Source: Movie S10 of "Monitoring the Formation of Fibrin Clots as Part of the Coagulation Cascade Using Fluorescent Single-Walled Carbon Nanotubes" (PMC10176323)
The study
The authors coat single-walled carbon nanotubes (SWCNTs) with DPPE–PEG, which binds the blood protein fibrinogen, and test whether the nanotubes' near-infrared fluorescence can be used to follow what happens when the enzyme thrombin acts on fibrinogen. The system is cell-free.

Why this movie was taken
It is one of a series on microscope slides, in buffer or serum, with different fibrinogen and thrombin concentrations, used to track individual nanotubes. Here a 20 µL droplet of 1 mg/L DPPE–PEG–SWCNTs in 10% fetal bovine serum with 2 mg/mL fibrinogen is filmed; a few seconds after filming starts (exact time not stated), 10 µL of thrombin is added by hand-off to the droplet during imaging (final 13 µg/mL). There is no imposed flow. Single grey panel: near-infrared emission above 900 nm (730 nm excitation, 100× objective), so bright signal reports nanotubes; fibrinogen and thrombin are not labelled. Images every 200 ms, 150 ms exposure; printed clock 0 to 599 s. Scale bar 10 µm.

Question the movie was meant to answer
How, if at all, does the motion of the nanotubes change over time when thrombin is added at this fibrinogen concentration in serum?

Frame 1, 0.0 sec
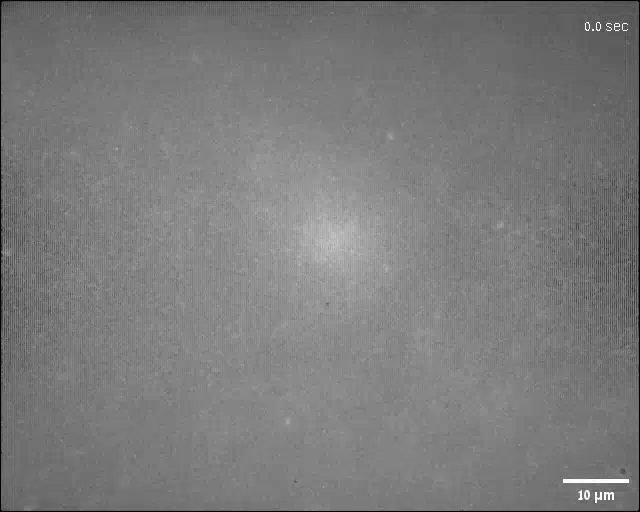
The system is a cell-free model of the last step of clotting. Fibrinogen, a soluble rod-shaped protein about 45 nm long, is here at 2 mg/mL, near the low end of normal human plasma, in dilute serum. Thrombin is known to clip the fibrinopeptides from its centre, exposing knobs that fit pockets on neighbouring molecules. The resulting fibrin monomers stack into half-staggered protofibrils, which bundle into fibres and branch into a gel. The DPPE–PEG coating binds fibrinogen, so the nanotubes could be built into or trapped by such a network. Fibrin itself is unlabelled, so any gel must be inferred from how the nanotubes move. Serum adds competing proteins and thrombin inhibitors, which could slow or weaken the response.

At 0 s thrombin has not yet been added, so fibrinogen should still be soluble and the nanotubes free to diffuse in the liquid. The frame fits a dispersed suspension: only a few faint, scattered nanotube spots stand out from a diffuse background, with no fibres or large clusters. The broad central glow probably comes from nanotubes out of focus or uneven illumination. Fast Brownian motion would also smear nanotubes within the 150 ms exposure, but one frame cannot show mobility; it only sets the baseline.

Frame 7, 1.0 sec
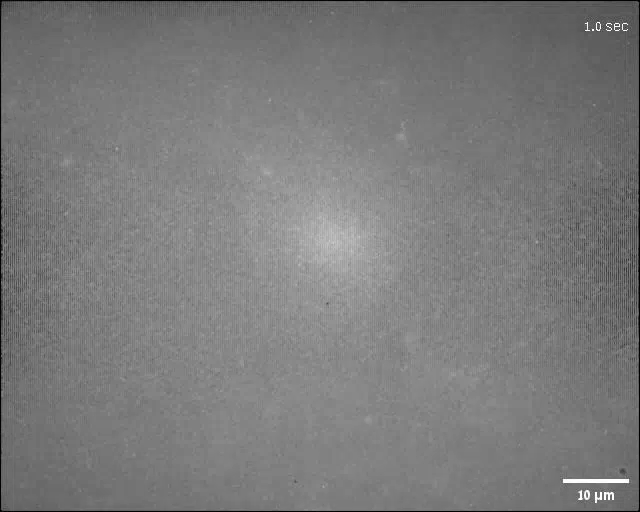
The nanotubes are mobile, as expected in a liquid where fibrinogen has not polymerised. Within one second most of the faint nanotube spots have been replaced: several seen at 0 s are gone from their places, and others appear where there were none. One spot above the centre may be the same nanotube moved by about 2 µm, a plausible Brownian step for a nanotube a few hundred nanometres long, but two frames cannot confirm its identity. The rest have probably diffused through the thin focal plane, although slow drift in the droplet could contribute.

A few pinpoint bright and dark marks stay exactly in place and are probably camera or optical defects, so they should not be counted as trapped nanotubes. The central glow also stays put, which favours uneven illumination. No surge or bulk disturbance suggests that thrombin has arrived, so this turnover is probably the pre-thrombin baseline; a gel should slow or stop it.

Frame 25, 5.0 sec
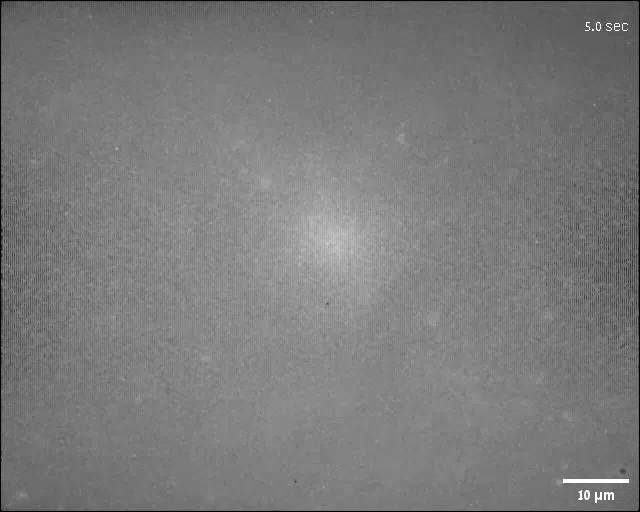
The nanotubes are still mobile, so the fibrinogen around most of them is probably still soluble. Across these 4 seconds most spots last only one sampled second. One nanotube, or small cluster, shines well above the rest at 2 s below and to the right of the central glow. At 3 s only a much fainter spot remains, about 1.5 µm away, which is probably the same nanotube leaving focus. Such brief visits fit diffusion through the shallow focal depth of a 100× objective. Some spots are softer and broader, probably because they lie slightly out of focus.

One spot above and to the right of the centre is an exception. A nanotube signal recurs there each second, shifting by no more than about 2 µm. It may be a slower nanotube or one loosely tethered to the glass, or successive nanotubes may pass there. With its neighbours still turning over, it does not indicate gelation.

The spots share no sweep or jump, so thrombin's arrival is not evident.

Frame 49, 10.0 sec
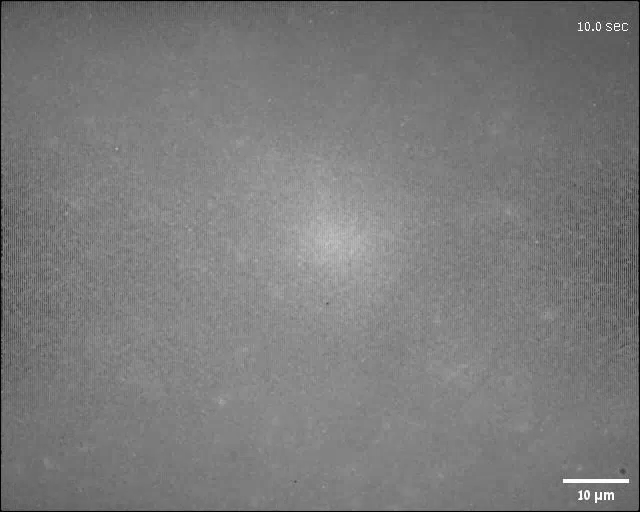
The nanotubes still move as if in liquid, with no sign yet of a fibrin gel holding them. Nearly all spots present at 5 s are gone by 10 s, and others have appeared, including one in the lower left. A few nanotubes persist for two consecutive seconds with shifts of under about 1 µm, then disappear, which fits slow sideways steps before diffusing out of focus rather than lasting capture. Some to the lower right of the central glow blur into soft patches or partial rings at 9 s, as nanotubes just outside the focal plane would.

The recurring spot above and to the right of the centre fades after 6 s to at most a faint trace, which weakens the idea that it was firmly tethered.

No shared sweep, defocus or flow marks thrombin's arrival. It may not have been added, or it may not have mixed into this region; early fibrinopeptide cleavage and short protofibrils could also leave motion unchanged until a network spans the liquid.

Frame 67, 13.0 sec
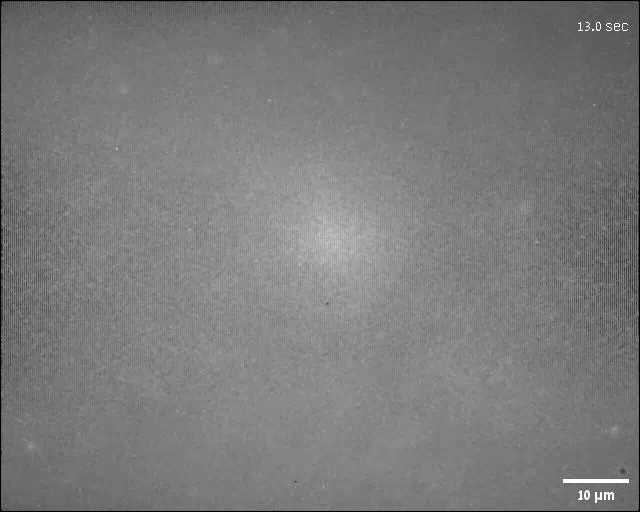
The liquid still lets the nanotubes move freely, so no fibrin network appears to be holding them 3 seconds on. In the lower right, a soft patch at 10 s resolves into small spots at 11 s, then one sharper nanotube with a blurred neighbour at 12 s, and is gone by 13 s. This sequence fits one or a few nanotubes passing through the focal plane rather than a growing aggregate.

The lower-left nanotube seen at 10 s can plausibly be followed to 12 s, stepping roughly 2.5 µm and then 1–1.5 µm before it disappears. Another faint signal, to the right of the central glow, recurs within about 1–1.5 µm each second. It could be a slower nanotube or successive visitors, and it alone does not show capture by a gel.

New spots at 13 s appear in several separate places, with no common flow or focus shift, so thrombin's arrival remains undetected. Cleavage into small, still-mobile fibrin oligomers cannot be excluded.

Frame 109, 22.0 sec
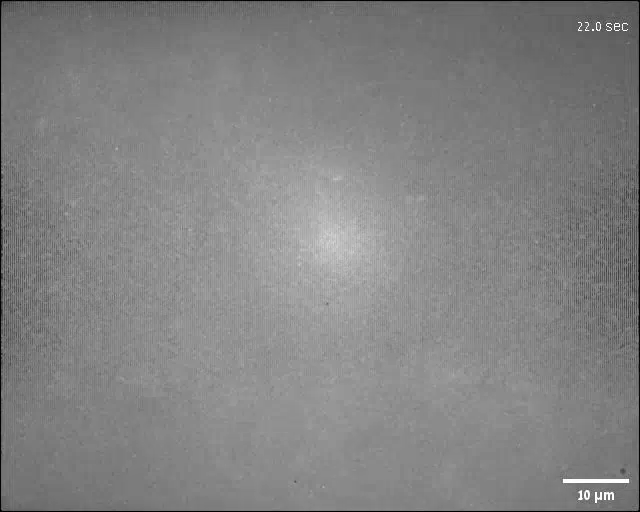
The nanotubes are still free to move through this interval, so no fibrin network appears to be holding them. Distinct spots continue to come and go from one sampled moment to the next. In the upper left and lower right, a few pairs of spots between 17 and 20 s could be the same nanotubes displaced by 2–3 µm in different directions, as expected for diffusion rather than a common drift.

At 22 s the droplet gives the first sign that someone is handling it: the diffuse background, steady to within about 1% until then, rises by about 6% across the whole field. Light let in or reflected as the pipette approaches is a likely cause, since nanotube emission should not rise everywhere within a second. In the same moment, one nanotube just above the central glow appears as a short horizontal streak about 1.5–2 µm long, and a fainter signal to its right is also stretched sideways. Liquid set in motion by the thrombin drop could smear them during the 150 ms exposure, but a long nanotube lying flat or a chance Brownian excursion would look similar. A gel should make nanotubes sharper and recurrent, the opposite of what is seen here.

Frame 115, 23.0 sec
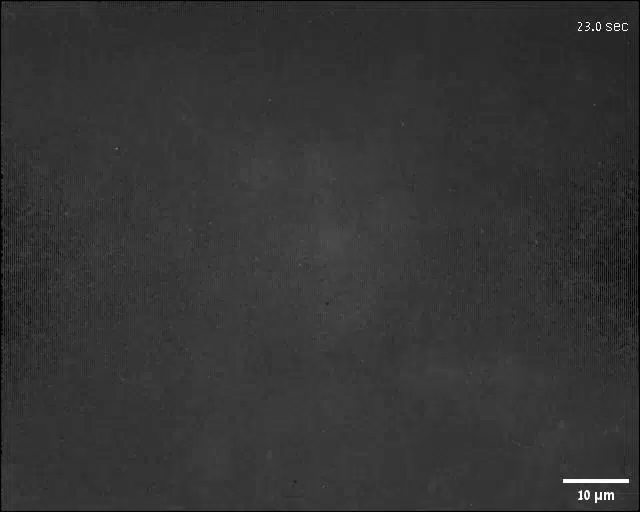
The droplet has probably just been disturbed by the hand-off addition of thrombin. Within one second the diffuse background drops by about 60% across the whole field and the central glow almost vanishes, a far larger change than any before. Fibrin assembly is an unlikely cause: thrombin spreading through the liquid should give an uneven, advancing change, not simultaneous darkening everywhere. Adding 10 µL to 20 µL would dilute the nanotubes by only about a third, and mixing takes time. Five other movies of this series darken in the same way between 23 and 26 s, so the fall is probably a shared handling step, such as shutting out room light once the drop is in, or a change in the droplet surface as it grows. The lost light should not be read as quenching of the nanotubes.

The streaked nanotube seen at 22 s is gone, while a few faint spots and soft patches, mainly toward the lower right, are probably nanotubes in or near focus. They show no sign of capture. If stray light was blocked, much of the earlier background and glow was not nanotube emission.

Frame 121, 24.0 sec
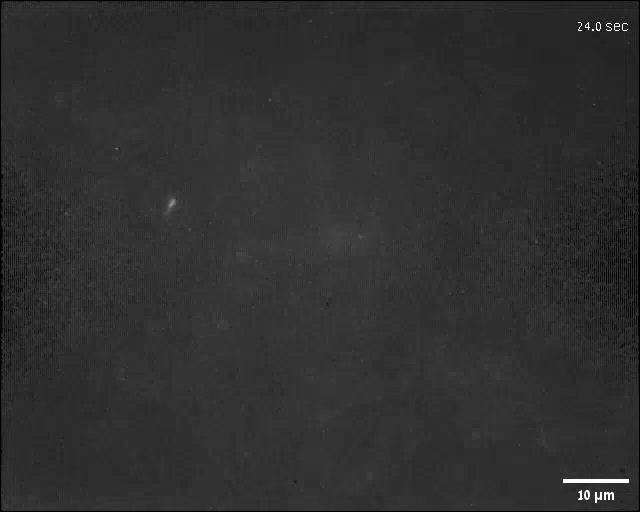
The nanotubes still fluoresce and remain mobile, so the darkening is not general quenching, and nothing yet suggests a fibrin network. Although the background stays low, one nanotube or small cluster, absent a second earlier, now shines brightly to the left of the central glow. Excitation is therefore still reaching the sample, which fits the idea that much of the lost background was stray light.

This signal is stretched obliquely over about 2 µm, with a fainter tail toward the lower left. If movement during the exposure smeared it, the speed would be roughly 10–15 µm/s, more easily explained by local flow from thrombin being added than by diffusion alone. A long nanotube or bundle would look similar, and no other spot shares the streak's direction, so flow remains a guess. It is unlikely to be a fibrin fibre, since fibrin is unlabelled. The other faint spots have mostly changed places, again without evidence of capture.

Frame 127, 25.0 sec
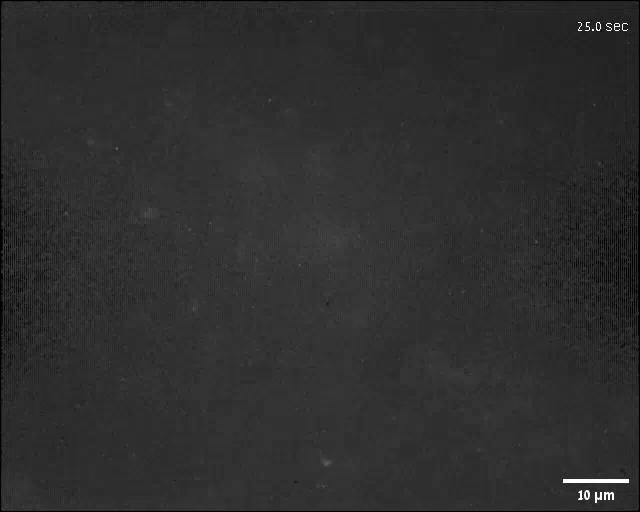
The nanotubes still move and leave focus freely, so there is no sign that fibrin has gelled around them. The bright nanotube or cluster to the left of the central glow has gone from its place within a second. A faint, soft patch now lies about 4 µm away, on the lower-left side where the earlier tail pointed. It may be the same nanotube sinking out of focus, although another could have drifted in. If it is the same one, its step fits diffusion or slow drift, and a steady flow at 10–15 µm/s would have carried it much farther. That weakens the flow reading of the streak and makes a long or tilted nanotube, or a very brief jolt, more likely.

Another nanotube has appeared near the lower edge, and a fainter one below the patch, with no common direction. The background stays low, so whatever darkened the field at 23 s persists. If thrombin has just arrived, fibrinopeptide cleavage may have begun, but nothing here reports it.

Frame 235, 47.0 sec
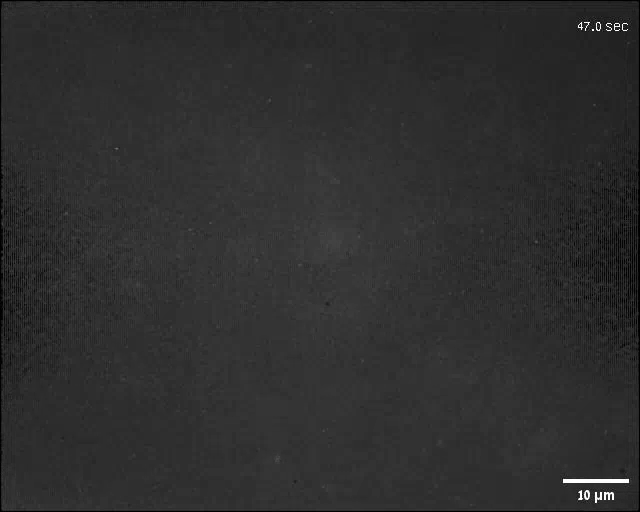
The nanotubes now begin to be held, the first response that fibrin assembly would predict, 10–17 s after the probable thrombin addition. Near the lower edge, a bright nanotube comes into focus at 38 s, moves about 1.4 µm by 41 s, and then stays near one place, still wobbling by roughly 0.3–0.4 µm. A second settles near the right edge, in the upper part of the field: it flickers there from about 37 s and is clear from 43 to 46 s. A third, near the top and left of centre, recurs within about 1 µm from 33 s. A free nanotube should wander several micrometres in these times. Protofibrils or a local network would do this, but sticking to the glass would look alike.

Others remain mobile. The nanotube near the lower edge at 25 s moves some 6 µm to the right by 29 s and is then gone, and one left of centre at 32 s stays for about 4 s before leaving. But visitors thin out quickly, from about 13 clear spots per frame before 22 s to about 4 by 30–40 s, although the darker background should make them easier to see. The background remains low, so a passing hand did not cause its fall.

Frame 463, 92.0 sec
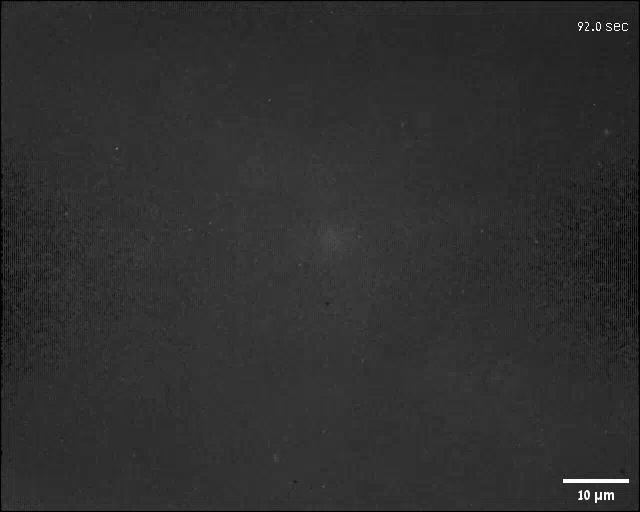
The captured nanotubes stay captured and the lower one becomes more tightly held, as expected if fibrin is building up around it. It shifts by about 0.5 µm between 47 and 60 s. Its scatter then falls from about 0.4 to 0.2 µm, and it keeps that place to 92 s. The nanotube near the right edge also holds its place, after a faint spell around 48–54 s, and about doubles in brightness by 87–92 s, probably because it settles into focus. The one near the top persists only as a faint, wobbling signal, so its hold is looser or it lies out of focus. None of the three was there at the start, so they are not camera defects.

Capture is still patchy: a brighter spot left of centre at 62 s is gone by 70 s. Yet mobile visitors go on thinning, from about two per frame at 50–60 s to fewer than one at 80–92 s, as trapping outside the focal plane, settling or dilution would all produce. Soft patches left of centre and in the lower right recur in nearly the same places over tens of seconds, so nanotubes out of focus may also be held. Adhesion to glass remains possible.

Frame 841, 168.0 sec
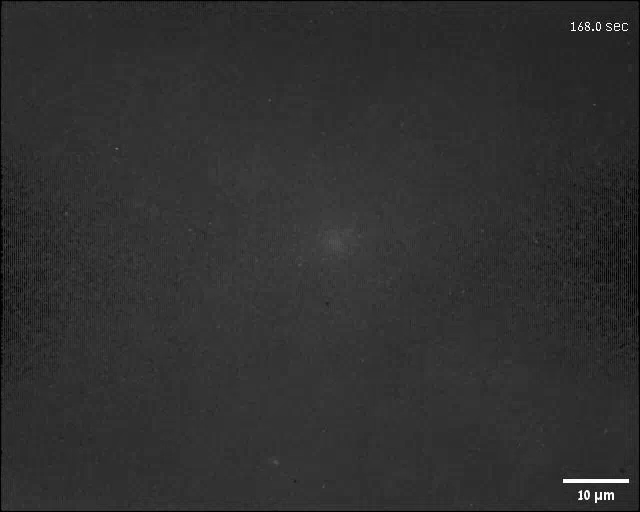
The holds loosen and rearrange, so whatever anchors the nanotubes is not yet fixed. The nanotube near the lower edge is steady to about 0.15 µm until 115 s. It then fades, wobbles by 0.4–0.7 µm and, over the next 40 s, comes to rest about 1 µm from its first place, brightening again from about 155 s. One nanotube probably slipped or swung to a new attachment. Faint signals between the two places during the change support this, but loss of the first and capture of another cannot be excluded.

The nanotube near the right edge dims after 98 s, and then only scattered signals appear within about 1–1.5 µm of its place, as if its tether had lengthened or it had come free. The one near the top fades out as well. A bright nanotube well left of centre appears at 143 s and is gone by 155 s. Nanotubes with a similar phospholipid–PEG coat diffuse through agarose gel (PMC5707610), so a porous fibrin network need not stop one that is not bound to a fibre. Incomplete assembly, slowed by serum inhibitors, would look similar.

The soft patch in the lower right recurs until at least 143 s, shifting and weakening, so it is poor evidence for trapping in depth. Glass adhesion remains possible.

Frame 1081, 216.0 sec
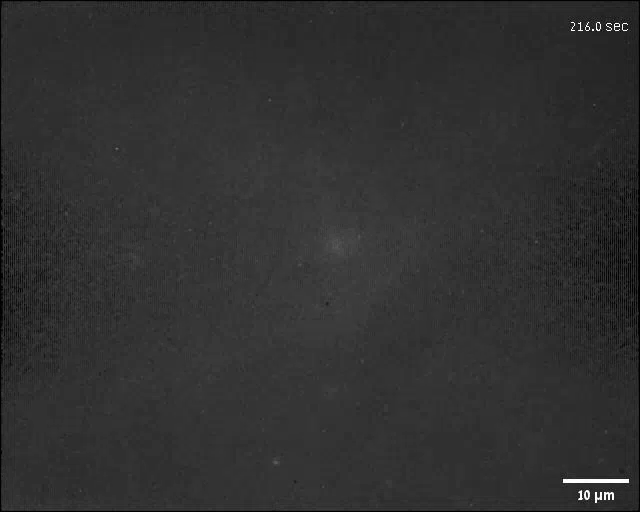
The lower nanotube is now held very tightly and a new one is caught at the left edge, so binding continues although no general gel is evident. In its new place the lower nanotube is visible every second to 216 s and scatters by only about 0.05 µm, against 0.2–0.4 µm in its first minute, though video compression may understate the motion. It is also about twice as bright from about 175 s. Fibrin fibres thickening around it would stiffen the anchor in this way. A flatter or firmer bond to the glass, lying in focus, would look the same.

A second nanotube appears at the left edge of the field at about 196 s and stays within about 0.3 µm. A soft signal well to the left of the central glow also begins to recur in one place from about 207 s.

Freely moving nanotubes are now rarely caught in focus, fewer than one spot in every two frames against about 13 per frame before thrombin. A faint patch in the lower left at 176 s is gone by 184 s, so some probably still move. The scarcity could mean that others are trapped outside the focal plane, but dilution, settling or loss to surfaces could also explain it.

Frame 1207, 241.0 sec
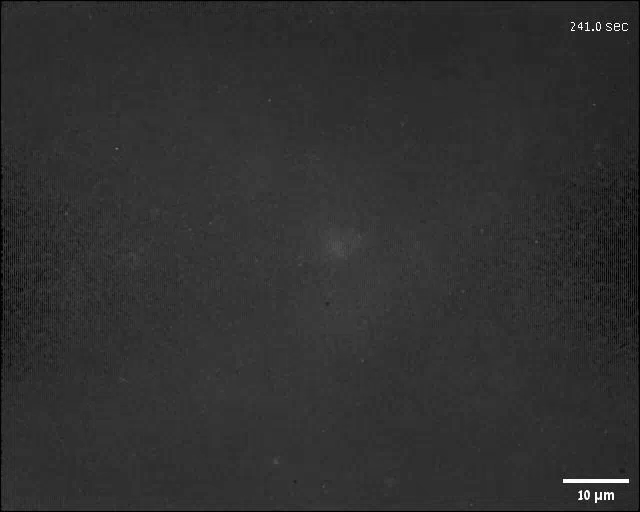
The nanotube near the lower edge is still tightly held, while the one at the left edge is lost and another, out-of-focus one stays, so binding is lasting for some and reversible for others. The lower one scatters by only about 0.05 µm through 241 s. It dims after about 232 s without moving sideways, as a small tilt or movement in depth on a stiff anchor could cause.

The nanotube at the left edge keeps its place until 234 s and has then gone, after about 40 s of holding. The soft patch well to the left of the central glow recurs in nearly the same place, brightening for a few seconds at a time, most clearly at 234–239 s, whereas the one below the glow is gone by 220 s. A nanotube caught by fibrin slightly above or below the focal plane would look like this, but the signal is faint, and one loosely bound to the surface is possible. No bright, freely moving nanotube crosses the focal plane, so mobility elsewhere remains untested.

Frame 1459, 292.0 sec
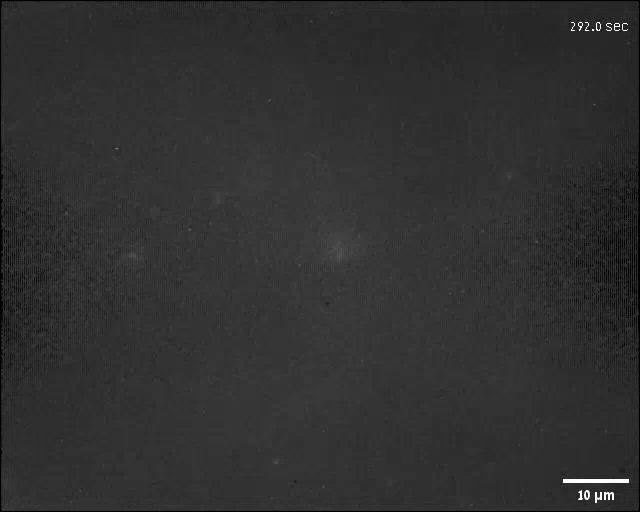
At least three nanotubes now seem to be held while others still move, so any fibrin network remains patchy or porous. The nanotube near the lower edge scatters by less than 0.1 µm through 292 s, varying slowly in brightness. The one well to the left of the central glow flickers within seconds: it is compact around 261 s and from 269 to 275 s, fades at 276–278 s, and is brightest at 290–292 s, all with no more than about 0.25 µm of sideways motion. The lower nanotube does not flicker with it, so a shift of the whole focal plane is unlikely. The left one is probably tilting or bobbing in depth on a loose anchor, as a flexible fibrin strand or a single loose bond to the glass would allow. A third, above and left of the glow, appears at about 266 s and then recurs in one place.

At 292 s, a soft patch above and left of the centre and a small spot toward the upper right have no counterpart in those places at 283 s. They are probably mobile nanotubes entering focus, which argues against complete arrest.

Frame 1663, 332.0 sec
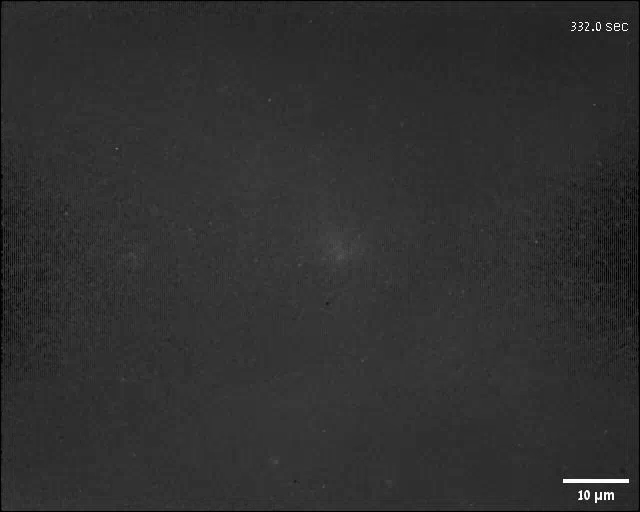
Held and mobile nanotubes continue side by side, so any fibrin network still looks patchy or porous. Both newcomers seen at 292 s are gone by 298 s. A spot in the lower right at 305 s is absent by 312 s, and another in the upper left at 326 s is gone by 332 s. At the left edge, a bright nanotube can be followed from 313 to 315 s, and more faintly to about 317 s, in steps of about 0.8–1.3 µm per second. It moves freely but stays in view longer than most did before thrombin, as slower diffusion in a thickening liquid would allow, though one track cannot show that.

The nanotube near the lower edge scatters by less than 0.1 µm. The left one dims by 298 s and stays mostly soft to 332 s in the same place while the lower one holds its focus, which supports local movement in depth on a flexible anchor. The one above and left of the glow is also intermittently present until about 333 s.

A faint spot to the right of the lower nanotube holds its place from about 305 s onward and is probably a further nanotube being caught. Glass adhesion remains possible.

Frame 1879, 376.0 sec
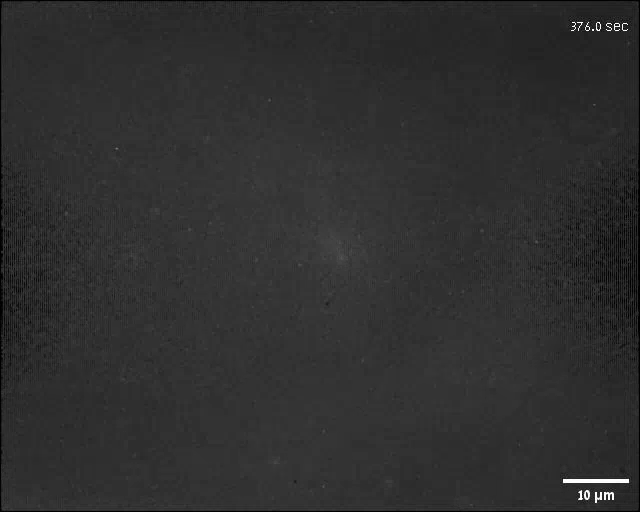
More nanotubes are held after another 44 s, while others still move between them, so if fibrin is anchoring them its network still looks patchy. The one near the lower edge scatters by about 0.1 µm. The left one stays within roughly 0.3 µm but alternates between a faint patch and a brighter, more compact spot, clear at 347 and 361 s. The one above and left of the glow, weak since 334 s, is steady again from about 354 s. The one to the right of the lower nanotube persists throughout, and a faint one above the left nanotube recurs from about 344 s. That makes about five held signals, gained one at a time.

Mobile nanotubes pass close by. One to the right of the lower nanotube moves about 3 µm between 359 and 360 s and is then gone. Another comes within about 2 µm of the held nanotube to its right at 368 s; a visitor is still near at 371 s while the held one is visible in its own place, so these are probably not one nanotube swinging on a tether. Binding therefore seems to hold individual nanotubes rather than the whole liquid. Glass adhesion still competes with fibrin.

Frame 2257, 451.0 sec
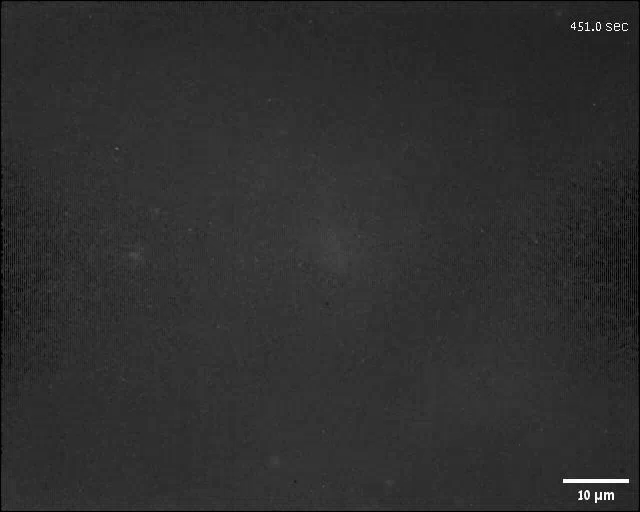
Most of the nanotubes already held stay held for another 75 s, so any fibrin network looks stable and still patchy rather than tightening into a uniform gel. The nanotube near the lower edge keeps its place to within about 0.3 µm but dims to about half its earlier brightness. The left one still switches between a faint patch and a compact spot, clear at 401 and 451 s, with little sideways shift, as expected on a flexible anchor, and becomes steadier toward the end.

The faint nanotube above the left one recurs in the same place through the interval and strengthens by 445–451 s. The one to the right of the lower nanotube also persists and brightens from about 435 s. The one above and left of the glow, by contrast, fades out after about 430 s, so holding can end.

Mobile nanotubes remain. Spots just above and to the right of the lower nanotube come and go at 407–428 s, and near the right edge a spot at 429 s is followed 4 s later by one about 1.7 µm away, then by none. Persistence alone cannot separate fibrin from glass adhesion.

